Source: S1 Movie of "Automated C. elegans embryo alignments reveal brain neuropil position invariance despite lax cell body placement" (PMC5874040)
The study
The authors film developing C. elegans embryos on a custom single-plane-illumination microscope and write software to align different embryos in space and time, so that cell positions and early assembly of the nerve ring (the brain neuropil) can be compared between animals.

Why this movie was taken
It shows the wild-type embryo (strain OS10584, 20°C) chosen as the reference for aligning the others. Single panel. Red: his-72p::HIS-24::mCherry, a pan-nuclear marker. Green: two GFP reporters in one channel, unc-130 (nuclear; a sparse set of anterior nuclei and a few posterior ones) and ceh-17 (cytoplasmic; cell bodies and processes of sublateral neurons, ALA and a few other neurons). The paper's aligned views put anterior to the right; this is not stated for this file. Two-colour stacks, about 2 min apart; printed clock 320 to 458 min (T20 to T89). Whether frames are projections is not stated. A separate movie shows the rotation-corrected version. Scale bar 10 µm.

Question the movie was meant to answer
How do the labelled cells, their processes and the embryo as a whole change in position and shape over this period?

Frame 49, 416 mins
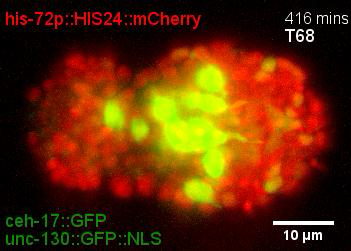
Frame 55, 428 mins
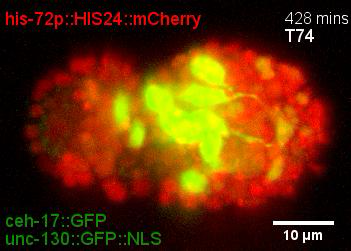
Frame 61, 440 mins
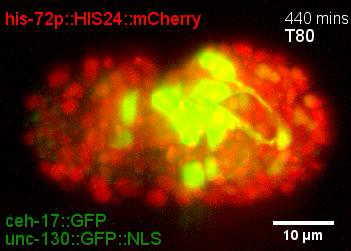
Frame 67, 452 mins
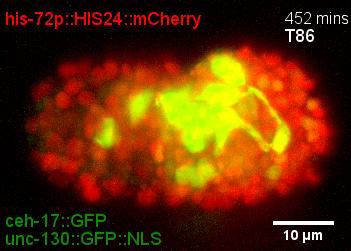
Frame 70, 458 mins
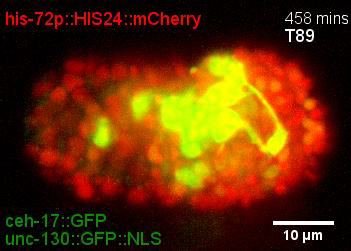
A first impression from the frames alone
The dim possible pharynx ends up beside the loop instead of inside it. At about 422 min the dim dome appears between the two main processes. From about 430 min a dim rounded domain lies on the dorsal-looking side of the first process, and at 440 to 458 min it is largely outside the nearly closed loop. Established knowledge: the nerve ring encircles the pharynx. Inference: the loop may be left and right ventral tracts converging, not a ring; or the dome may be deeper and displaced in projection by rolling; or the dome is not the pharynx. This bears directly on calling the loop an early nerve ring.

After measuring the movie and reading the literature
Embryo rolling makes foregut seem beside ring
In one embryo a dim tissue, probably the foregut, seems to slide out of the forming nerve ring, but in the authors' roll-corrected version of the same film it stays beside the ring's lower strand throughout, so the slide is most likely a viewing effect.

As the worm's brain neuropil begins to form, left and right sublateral axons grow dorsally and meet near ALA; the finished ring encircles the pharynx. The first reader saw a dim domain first between the two bright processes and later beside the nearly closed loop, and asked whether the loop is really a ring.

Two tests the question needs could not be made: a transverse section showing whether the loop goes round the dome, and a marker showing that the dome is pharynx. A third, predicting the shift from an independent measure of roll, was tried and failed.

The picture is there, in the one uncorrected movie. The distance from the lower process to the dome's lower edge grows from 25 to 48 pixels between frames 48-52 and 58-64, and GFP just inside the process relative to just outside falls from about 1 to about 0.5.

In the authors' roll-corrected version of the same embryo the gap at those times is 53, 54 and 50 pixels and the early ratio is already 0.35-0.48. The dome is on the outer side of the lower process from when that process can be followed. Between the two versions, process and dome edge are displaced in opposite directions, with time courses anticorrelated at r = -0.89, as expected if they lie at different depths. So rolling is the likeliest cause, the explanation the first reader listed as one option; doubt about the ring gains no support from the shift.

Some results weaken this. The anticorrelation is a slow trend and vanishes frame to frame (r = +0.33). The corrected movie is not perfectly still: a superficial nucleus moves 19 pixels while the dome stays put. Alignment overlap in the paper is about 0.6-0.7. Late in the movie the loop interior brightens to dome level in both versions, probably glow. A real twist of interior against surface is therefore unlikely rather than excluded.

The side-by-side end view, present in two of two embryos, is unsurprising: wild-type rings are oblique with ALA at the forward apex, so a bulb behind the dorsal half should project beside the opening. The dome is probably the pharynx, a long anterior block that shortens to a bulb, as published. The source paper reports the roll and the tilt but was not found to discuss the dome.

Open: whether the pharynx passes through the loop at 458 min or the loop lies at its front end. As a finding this ranks low; its use is a caution against reading relative positions from the uncorrected movie.

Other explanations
1. The dome really moves relative to the processes (about 10%). For: S2's correction comes from segmented nuclei and could absorb a twist of head surface against interior; a superficial nucleus moves 19 px against the dome in S2; the independent roll prediction failed. Against: process-dome gap flat in S2.
2. The loop is two converging ventral tracts, not a ring round the pharynx, by 458 min (about 10%). For: no opened file shows encirclement; process tips reach or pass the dome's front edge. Against: the paper puts ALA at the dorsal apex and describes dorsal meeting of left and right bundles; Fig 7B, D, F show closed oblique loops. A loop round or just ahead of the bulb's front end is not excluded.
3. The dome is not pharynx (about 30%). For: neither reporter is described as pharyngeal in the passages read. Against: shape, rear border, shortening, same place in 2 of 2 embryos.
4. Two separate dim domains, one inside and one outside (about 15%). For: S1 frames 54-56 look like two patches, and a dim signal remains in the loop late on. Against: at frames 36-44 S1 shows one domain, and S2 shows one rounded dome below the process with a darker interior.
5. Focus, bleaching or display change (under 3%). Against: dome brightness 94-110 over frames 50-70.

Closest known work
Nearest: PMC5874040 (source; passages and figures opened): same embryo, roll, tilted ring, ALA apex; it does not mention the dome or its place relative to the ring. What is left as new is only the caution that this relative position cannot be read from the uncorrected movie.
PMC7544503 (passages opened): the pharyngeal primordium retracts into a bulb by apical constriction, neuroectoderm moves to its anterior and ventral sides, and the nerve ring ultimately encircles it. Same as the shortening dome; no comparison with this loop.
PMC8843091 (passages opened): neurites circumnavigate the ring and meet at the dorsal midline, pharynx drawn inside; different neurons (AIB).
PMC5253673 (passages opened): unc-130 reporter and nerve-ring entry timing; no dim pharyngeal domain in the passages read.
PMC3764189, PMC4395870 (search summaries only): pharynx tube formation; later pull of the elongating pharynx on the anterior epidermis.

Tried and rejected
Predicting the shift from an independent roll estimate: failed (impossible angles, fits no better than zero depth). Absolute depths from surface nuclei: rms 3-8 px, unreliable. First-difference anticorrelation of process and dome displacements: not found, r = +0.33. Late front-edge tracking of the dome: the finder jumps to ALA and processes. Timing in the second embryo: threshold-dependent. Reporter expression in pharynx: two searches found no relevant paper. Bleaching or focus: rejected by stable dome brightness.

